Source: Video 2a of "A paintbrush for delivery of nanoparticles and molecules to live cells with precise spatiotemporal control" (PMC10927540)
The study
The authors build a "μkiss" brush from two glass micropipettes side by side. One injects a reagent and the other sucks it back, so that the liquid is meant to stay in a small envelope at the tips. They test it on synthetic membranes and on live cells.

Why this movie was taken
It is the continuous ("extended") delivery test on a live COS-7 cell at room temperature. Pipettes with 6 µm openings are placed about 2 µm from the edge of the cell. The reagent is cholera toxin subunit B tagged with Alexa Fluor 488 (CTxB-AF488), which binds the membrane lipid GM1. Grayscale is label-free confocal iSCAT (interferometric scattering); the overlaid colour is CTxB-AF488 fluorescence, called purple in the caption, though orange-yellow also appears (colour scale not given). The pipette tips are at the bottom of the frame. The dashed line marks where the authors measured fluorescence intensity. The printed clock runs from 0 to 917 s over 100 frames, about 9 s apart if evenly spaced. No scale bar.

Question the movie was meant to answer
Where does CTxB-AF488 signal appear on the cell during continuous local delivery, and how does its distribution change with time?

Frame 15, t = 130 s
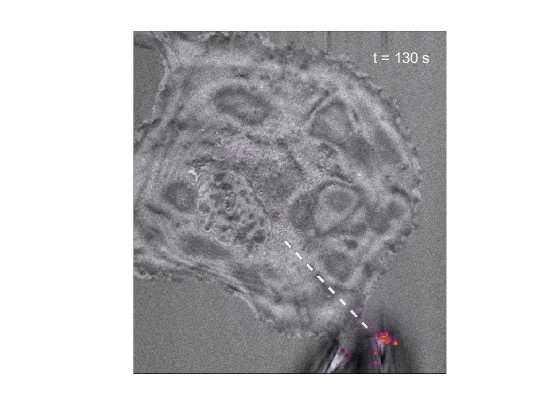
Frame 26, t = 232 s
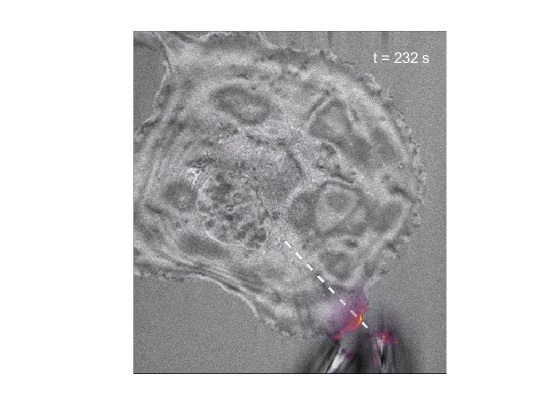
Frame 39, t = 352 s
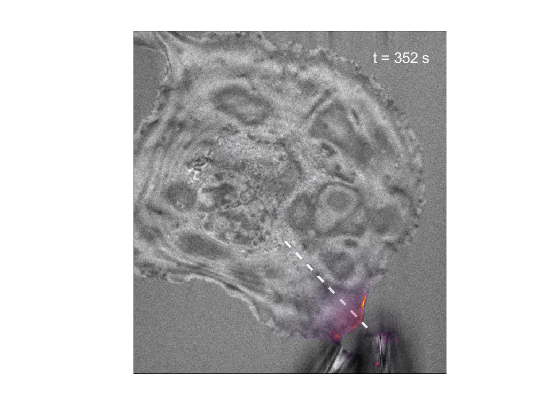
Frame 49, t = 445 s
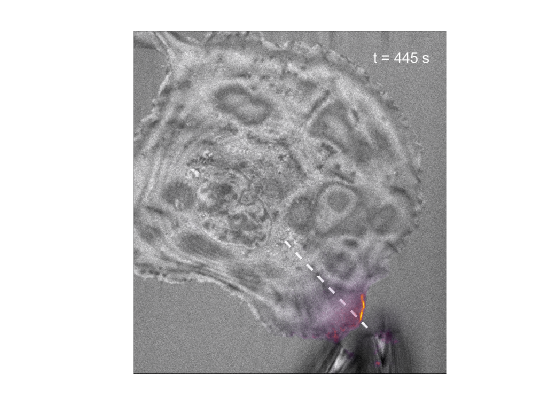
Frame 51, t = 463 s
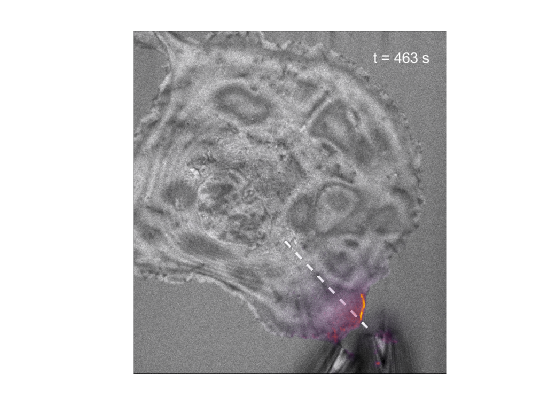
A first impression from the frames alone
Separate dark bodies in the probable nucleus coarsen into patches and winding bands. Seen: from 9 to 130 s the compartment holds many small, separate dark bodies. By about 232-306 s they merge into larger patches, and by about 700-806 s winding bands and a broad dark area replace them. The pattern does not return to the start, while the large contours around it change much less. Established: iSCAT contrast depends on optical path and can invert with height, so dark does not mean dense. Inference: a rippled nuclear envelope or the thin layer beneath it may be relaxing, with ripples merging as the nucleus flattens, swells or loses cytoskeletal support. Moving organelles or slow chromatin change are alternatives. The faster change seems to follow the start of delivery, but one cell cannot separate toxin, flow, cooling, light dose and focus drift.

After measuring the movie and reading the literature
Shifting mottled pattern at a cell's probable nucleus
In one living cell, a patchwork of dark spots seen by label-free light interference at the probable nucleus kept rearranging and grew patchier over 15 minutes, with no detectable change of pace when the tagged cholera toxin subunit arrived; what moves was not identified.

First, the limits. This is one cell in one movie. There is no nuclear label, z-stack or untreated time-lapse, so the cause is untested.

A COS-7 cell lies on glass while pipettes wash one edge with fluorescent cholera toxin subunit. Away from that edge is an oval about 18 x 14 um, the size expected of a nucleus, holding a dark mottle in the label-free channel. The first reader saw separate bodies give way to patches and bands, and suspected a relaxing nuclear envelope responding after delivery began.

The change is real. Bodies present early are replaced by other shapes. Correlation with frame 10 falls to 0.39 by frame 98, against 0.63-0.94 in three contour regions. In-plane drift is negligible after frame 2.

Patches do enlarge: 1.24- to 2.54-fold in 15 of 15 analysis settings, and blurring the early frames does not reproduce it. But this is not steady coarsening. Body counts fall and partly recover, and the correlation length rises and falls back. Nor is it unique to the oval: one of three contour regions also enlarges in 12 of 15 settings, and perinuclear cytoplasm turns over as fast at short lag.

No link to delivery was detected. Fluorescence reaches the cell at about frames 15-18, yet loss of correlation over five frames is 0.209 before and 0.222 after. With another filter the first 100 s after delivery were slightly faster, within the scatter. Only about 14 frames precede delivery, so a small effect could be missed.

What moves? The authors' group showed that this microscopy maps the underside of the nucleus as a surface with several hundred nanometres of relief, so slow height changes could redraw the mottle. Cytoplasmic material may contribute: a ring-like body sits in the middle early, and a granular wedge later joins the centre to the rim. Few blocks simply slide sideways. A mixture of envelope relief and sub-nuclear organelles is my inference, at about 60%.

Focus or height drift is the chief rival. Backgrounds brighten, some contours fade and pipette detail softens. Stress-fibre contrast holds, which argues against drift as the only cause, but without a z-stack it stays open.

The paper plots only the fluorescence. Its medium-only control pair shows, by eye, altered detail in a central mottled zone after 30 minutes with contours preserved; that zone's identity is uncertain. What remains new beyond PMC10081331 is a minutes-long time course of such a mottle, in one unlabelled cell.

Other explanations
Main-cause odds, best reading about 60%.
1) Slow focus or cell-height drift, about 20%. FOR: two of three contour regions change (0.77, 0.63), one loses contrast (sd 15.3 to 13.2), background brightens, pipette fine contrast falls 7.7 to 5.9, nuclear median relative to background falls 1.13 to 0.95, and one contour region enlarges in 12 of 15 settings. AGAINST: stress-fibre stripe contrast does not fall (3.8 to 4.25); simple blur does not reproduce the enlargement, although blur does not model axial defocus in interference contrast; the frame 1-2 jump left the compartment at 0.84 and contours at 0.48-0.67, weakly informative because overlay and padding affect frame 1 and the amount of refocus is unknown.
2) One-way flattening or ripple merging of the nucleus, the first reader's idea, about 10%. FOR: patch area up in 15 of 15 settings. AGAINST: count and autocorrelation length partly recover. Outline was viewed, not measured.
3) Response to CTxB, flow, cooling or light, about 5%. AGAINST: no rate change at onset for delivery. Cooling and light act throughout, so they are not excluded by that test. Only about 14 frames precede delivery, so a small effect is also possible. In the medium-only pair central details also differ after 30 min without obvious coarsening.
4) Chromatin or nucleolar change, about 5%. iSCAT in transmission can see nucleoli and chromatin motion; no test here.
Organelle motion alone is inside the best reading and cannot be separated from envelope relief.

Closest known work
Nearest: PMC10081331 (opened, passages). Same group and modality. Same: rippled basal nuclear envelope (HeLa) by confocal iSCAT; in COS-7, ER sheets with contrast inversions over 16 s. Differs: the nuclear envelope passages read give a static z-stack topography. Left as new: only a 15 min time course of such a mottle in one unlabelled COS-7 cell.
PMC6692322 (opened): confocal reflectance interferometry, nuclear envelope fluctuation median about 2.6 nm rms, mouse ES cells, milliseconds; far smaller and faster.
PMC10338514 (opened): HeLa nuclear shape fluctuations across the cell cycle, labelled envelope, equatorial contour.
PMC11196589 (opened): chromatin dynamics by transmission iSCAT.
PMC13650492, PMC12910434, PMC11033523 (search openings only): nuclear wrinkles vary with geometry, shear or contractility.
PMC13194982 (opened): no match for nucleus terms in the short text available.

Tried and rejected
Rate breakpoint at delivery: none detected. In-plane drift as cause: rejected. Lateral carriage of whole bodies as main cause: not supported. Steady growth of feature size: not supported by counts or autocorrelation. My earlier idea that loss of fine contrast makes the patches look larger: rejected by the blur test. Repeated frames or later splices: no sign in frame differences; one jump at frames 1-2. Repeat in other movies: none suitable among those opened.

